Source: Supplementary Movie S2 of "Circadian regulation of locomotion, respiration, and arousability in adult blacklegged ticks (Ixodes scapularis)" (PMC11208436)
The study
The authors record adult male and female Ixodes scapularis under controlled light cycles, measure locomotion and CO2 release, and test how resting ticks respond to stimuli. In the daytime tests, groups of lab-reared females were given a mock stimulus, vibration, a sound sweep, an air puff at 4, 25 or 37 °C, or a puff of pure CO2.

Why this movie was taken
The text cites it as an example from the daytime stimulus tests. It is a close-up colour view of one tick from above, in a single panel, with no fluorescent marker; colours are natural. The tick is probably a female, judged from its appearance. The available caption does not say which stimulus was used, when it was given, or whether the tick is wild or lab-reared. The close-up differs from the overhead group recordings used for tracking. No clock, scale bar or label is visible in the frames supplied; real timing is unknown.

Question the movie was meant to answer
Does a resting tick change its posture or position around a stimulus, and if so, how?

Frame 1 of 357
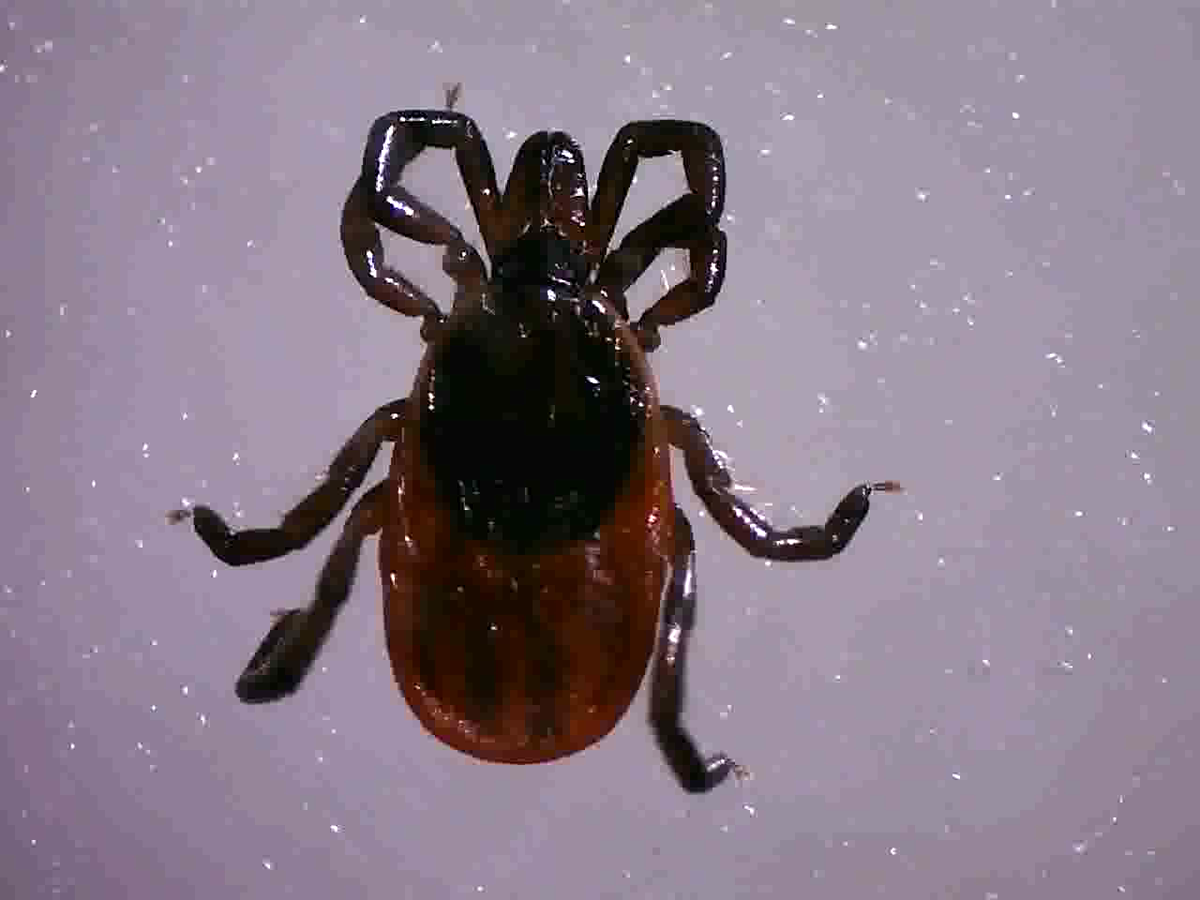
This is an adult blacklegged tick, almost certainly an unfed female: the hard, dark scutum shields only the front of her back, leaving the reddish, expandable cuticle behind it exposed, and her body is not swollen with blood. At the front, the capitulum carries the mouthparts between paired palps. Eight legs serve walking, but the first pair doubles as sensory limbs, because each foreleg tarsus bears a Haller's organ, known from other work to detect host odours, CO2, humidity and heat. *Ixodes* lacks eyes, so these organs and the sensory hairs carry much of the information about a nearby host. Muscles flex the legs, while haemolymph pressure helps extend them, as in other arachnids.

An unfed tick must make finite reserves and body water last until a host arrives, so resting saves both. The experiment asks what cue is strong enough to break that rest.

Her posture now fits rest: both front pairs are sharply folded, with the forelegs bent in beside the palps rather than raised and spread as in questing. The rear pairs are splayed outward, several ending with the tarsus tip turned up or out. One frame cannot show stillness, however, nor separate rest from a pause or from the aftermath of a disturbance.

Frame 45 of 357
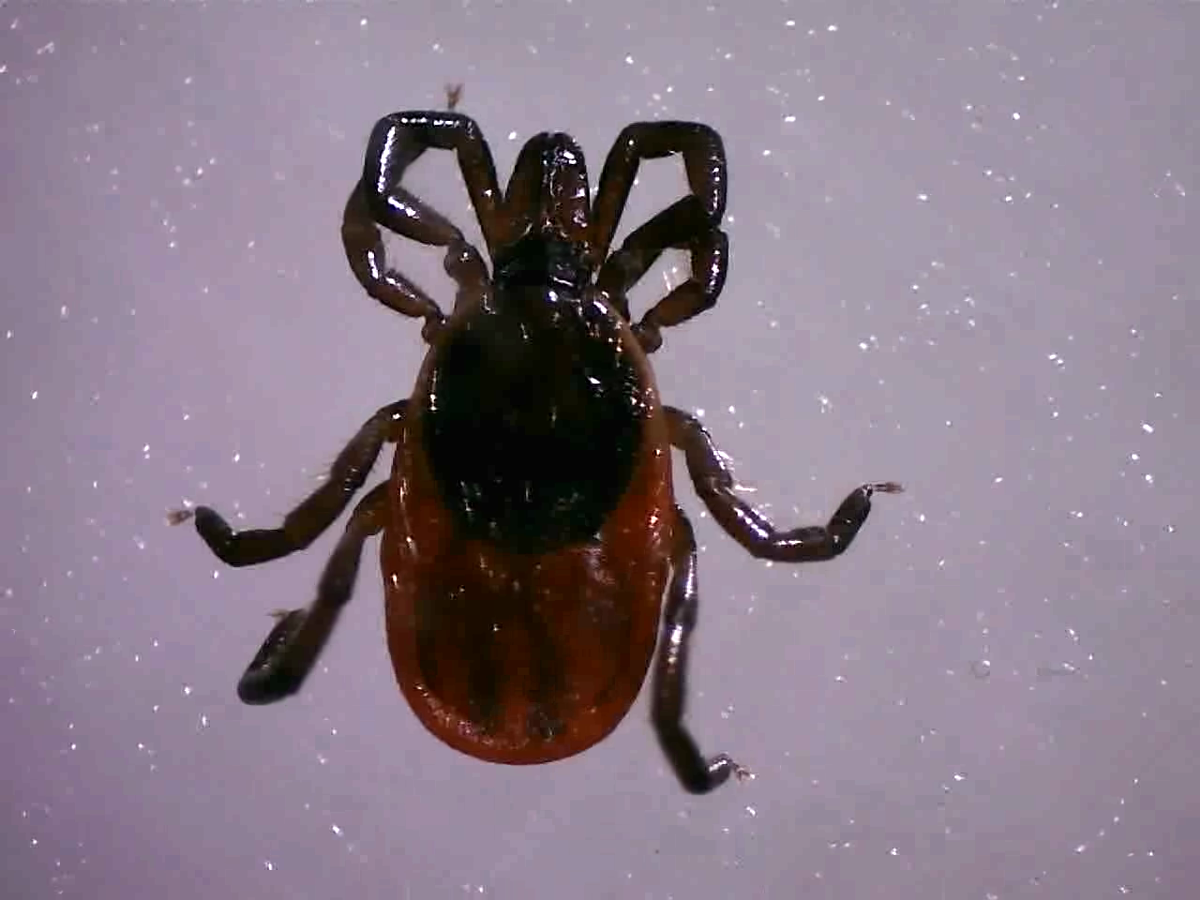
The tick stays at rest: she takes no step, and her forelegs, palps and splayed rear legs hold the same pose throughout. This adds the stillness that the first frame could not show, although with real timing unknown, a long pause or a freeze after handling remains possible.

She is not visibly sampling the air either, since neither foreleg lifts or waves its Haller's organ. That does not make her insensitive: the sensory hairs can still register odour, heat or air movement while the leg is folded, so the block to action may lie in the central nervous system rather than at the receptors. Holding the legs flexed, with the claws of several feet turned outward, probably takes little muscular effort and little haemolymph pressure, fitting an energy-saving state.

This stretch can serve as a still baseline. It cannot show that she ignored a cue, because nothing reveals whether one has been given.

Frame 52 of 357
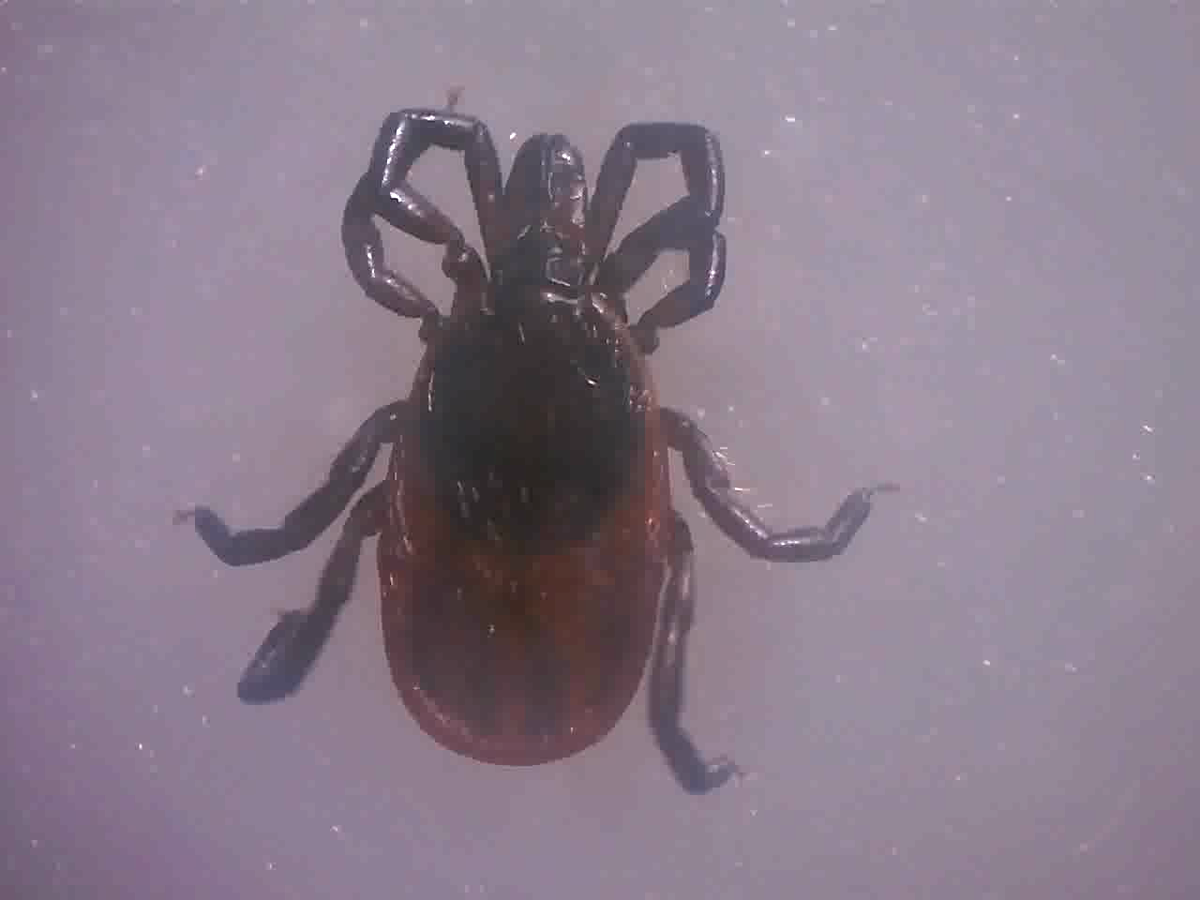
The tick holds her resting posture: no leg leaves its place, the folded forelegs stay beside the palps, and the splayed rear legs keep their angles. What changes is around her. A haze builds over the whole view within a few frames, lifting the dark of her cuticle, dulling the brightest glints and blurring her outline, so she has not changed colour. That mix fits scattering by a fogged surface better than a change of lighting or exposure.

The fog could be moisture condensing on the lens or cover from a warm, humid puff such as breath, though a cold puff chilling the cover could also fog it. The whole scene also shifts very slightly as the haze arrives, tick and substrate together, so the set-up was probably nudged and vibration may be part of the stimulus. If it is breath, she may meet heat, humidity, CO2 and air movement together, all of which ticks are known to sense, several through Haller's organ.

Her stillness would then mean that the cue has not yet reached the receptors, or that their signals have not yet roused the motor circuits in the synganglion, the tick's fused brain. It is too early to call her unresponsive, and small twitches of the tarsi could be lost in the haze.

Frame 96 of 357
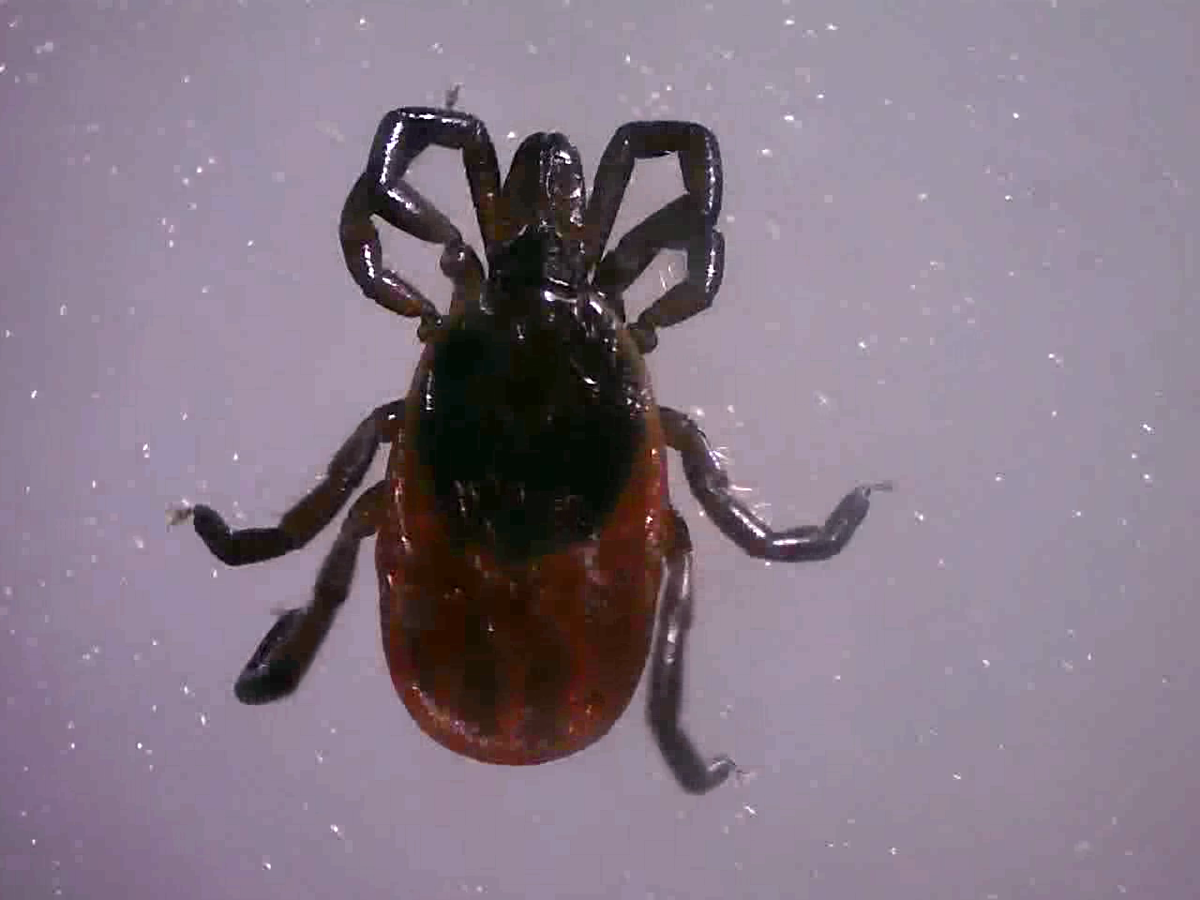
The tick rests through the whole episode: the haze is thickest about ten frames after the last note, then thins steadily until most of her is sharp again, with only a faint veil left over her right rear legs, and she has neither stepped nor unfolded a foreleg. Her leg joints and tarsi lie where they did before, apart from offsets too slight to call movement, so any twitch hidden by the haze left no lasting change of posture.

The fast build-up and slow clearing, earlier on her left than on her right, fit moisture evaporating from a surface and not a change of exposure. A similar haze passes over a second resting tick, a male, in the study's companion movie, so it is probably a delivered event such as breath or another puff, though neither movie labels it. If breath did reach her, its heat, CO2 and moisture have come and partly dispersed without an immediate escape or questing response. Her Haller's organs may still have signalled; the synganglion might need stronger or longer input before it drives the legs. In other work, ticks can take seconds or longer to activate, so a delayed response remains possible.

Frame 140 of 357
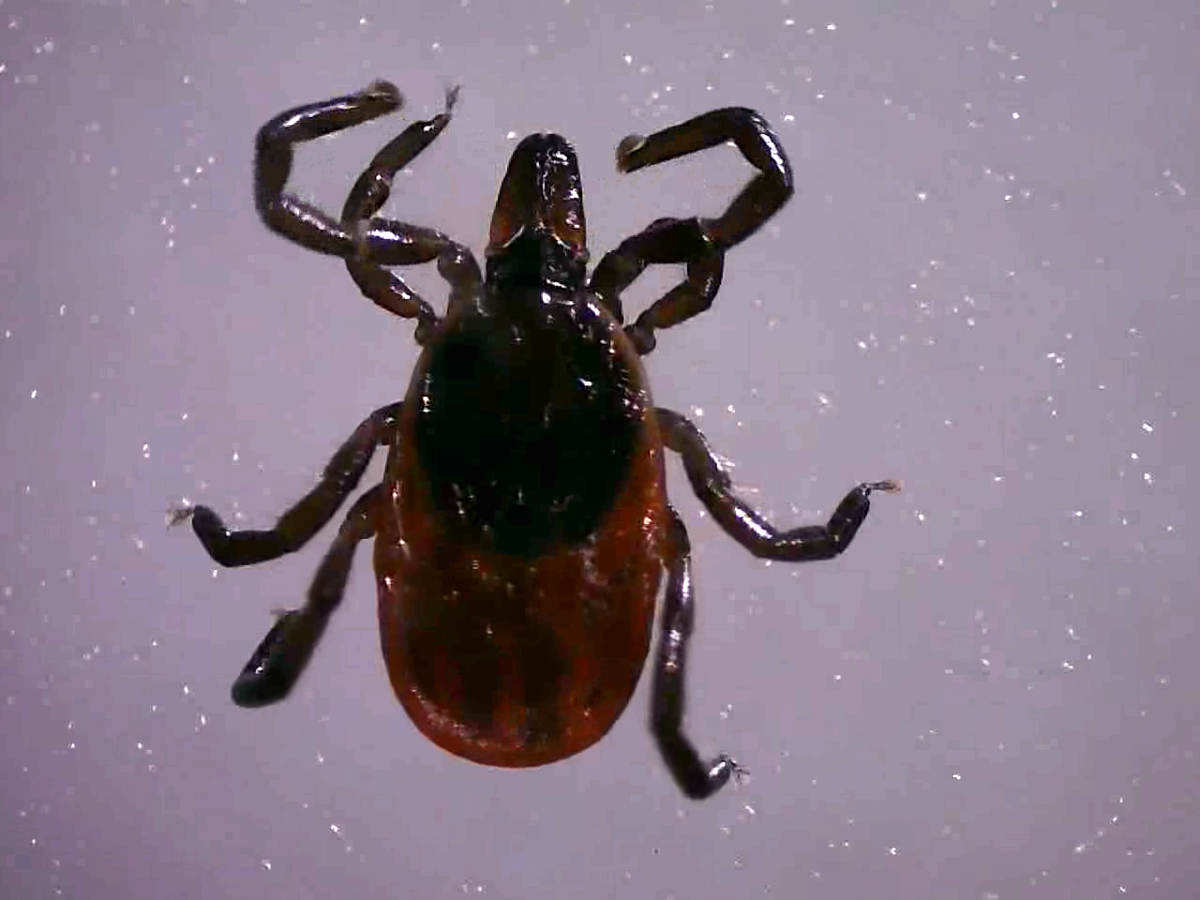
The tick is now rousing, and her sensory legs move first. After holding still while the last haze clears, she shifts her left foreleg slightly, then swings it outward and frees its tarsus from beside the palps. The right foreleg follows, until both are spread with their tips in the air. Her second and rear legs stay planted or splayed as before, her palps remain closed and her body has not advanced.

This opens the Haller's organs to the surrounding air and resembles the start of a questing posture, so she is probably sampling before committing to walk. The synganglion seems to have released the foreleg motor circuits separately from those for walking. Muscles at the leg bases probably swing the limbs out while haemolymph pressure helps open the joints.

The delay supports a slow response to a breath-like cue, weakening the idea that she ignored it, but without a marked stimulus or control, spontaneous waking remains possible.

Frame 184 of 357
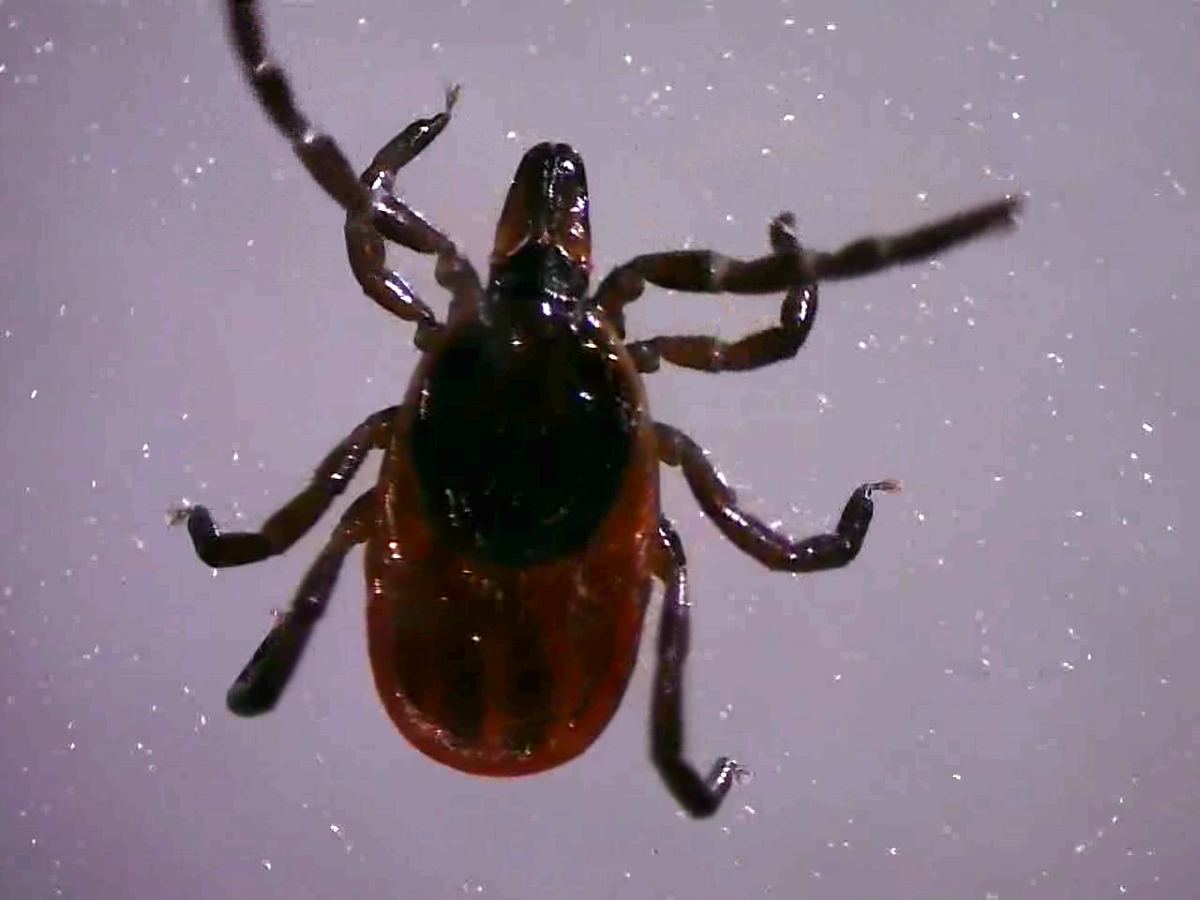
The tick moves from opening her sensory legs to scanning with them, and begins to recruit the walking legs. Both forelegs straighten first, their tips blurring as they rise toward the camera, which lifts the Haller's organs into clear air in a questing-like spread. The left foreleg then sweeps forward while the right swings outward and back. Holding the two organs far apart and moving them probably helps her compare odour, heat or CO2 across space.

Late in the interval her right second leg unfolds from under the foreleg and its tarsus travels outward, so that foot has very probably left its hold and begun a first step, not yet landed. Her body pivots slightly to the right at the same time. Arousal therefore seems to spread backward through the synganglion's leg circuits. The left second foot keeps its claws in place, and the third-pair tips also hold as the body turns, so all three are probably gripping.

This looks like orientation before walking, but no cue direction is known, so the turn cannot be called attraction or avoidance.

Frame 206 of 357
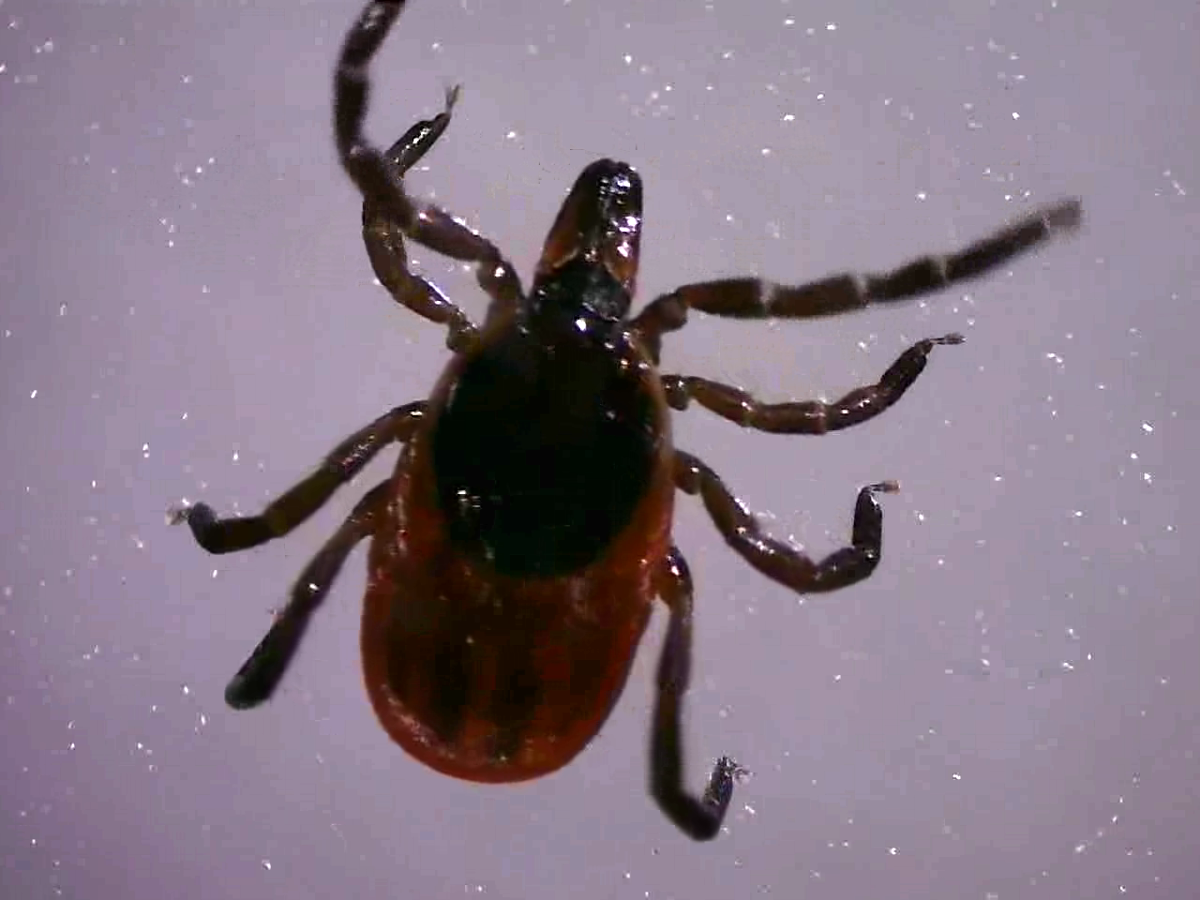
The tick now completes her first step and turns on anchored feet. Her right second leg swings its tarsus clear of the foreleg, quickly outward and back, then sets it down with the claws extended. That tip then stays fixed while her body pivots further to the right, by roughly 10°, as expected of a foot that has gained a grip. The other walking feet also keep their places: the left third leg stretches as the right third bends, so right-side flexors are probably pulling while left-side joints open. The left second leg, its claws still at their old hold, is probably another anchor.

Her forelegs scan together, sweeping toward her left, then back toward her right as she turns. The right tip comes into sharp focus before blurring again, so it probably dips toward the substrate, perhaps to touch it. Synganglion circuits now couple sampling with posture, but she has repositioned rather than walked, and nothing shows what drew the turn.

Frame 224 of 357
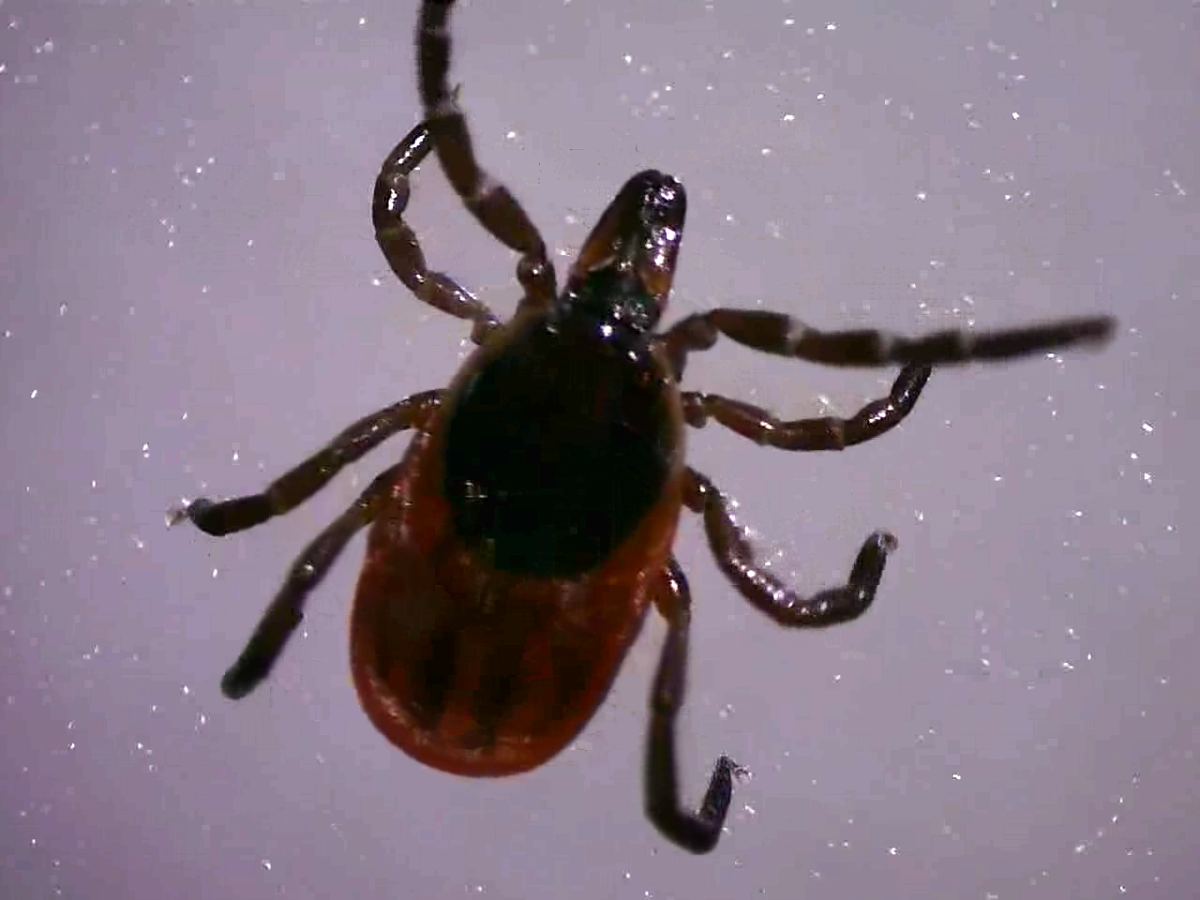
The tick keeps turning to her right, and the step cycle now reaches her third legs. For most of the interval she pivots on planted feet. The left second tarsus stays put while its leg bows more strongly, and the right second tarsus holds until the foreleg hides it. The left third and right fourth tips also keep their places, so leg muscles and joint extension are probably still swinging the body against these grips.

Late on, the right third leg breaks this pattern: its tarsal tip leaves its long-held place and moves quickly rearward, with the claws no longer reaching outward. The tick has probably unhooked that foot as the turn folded the leg, to reset it further back. Whether it has landed is unclear.

Her forelegs stay raised and spread, but now move mostly with the body, so turning largely redirects the Haller's organs. Stepping one leg while others hold suggests coordinated circuits in the synganglion, though she still has not walked forward.

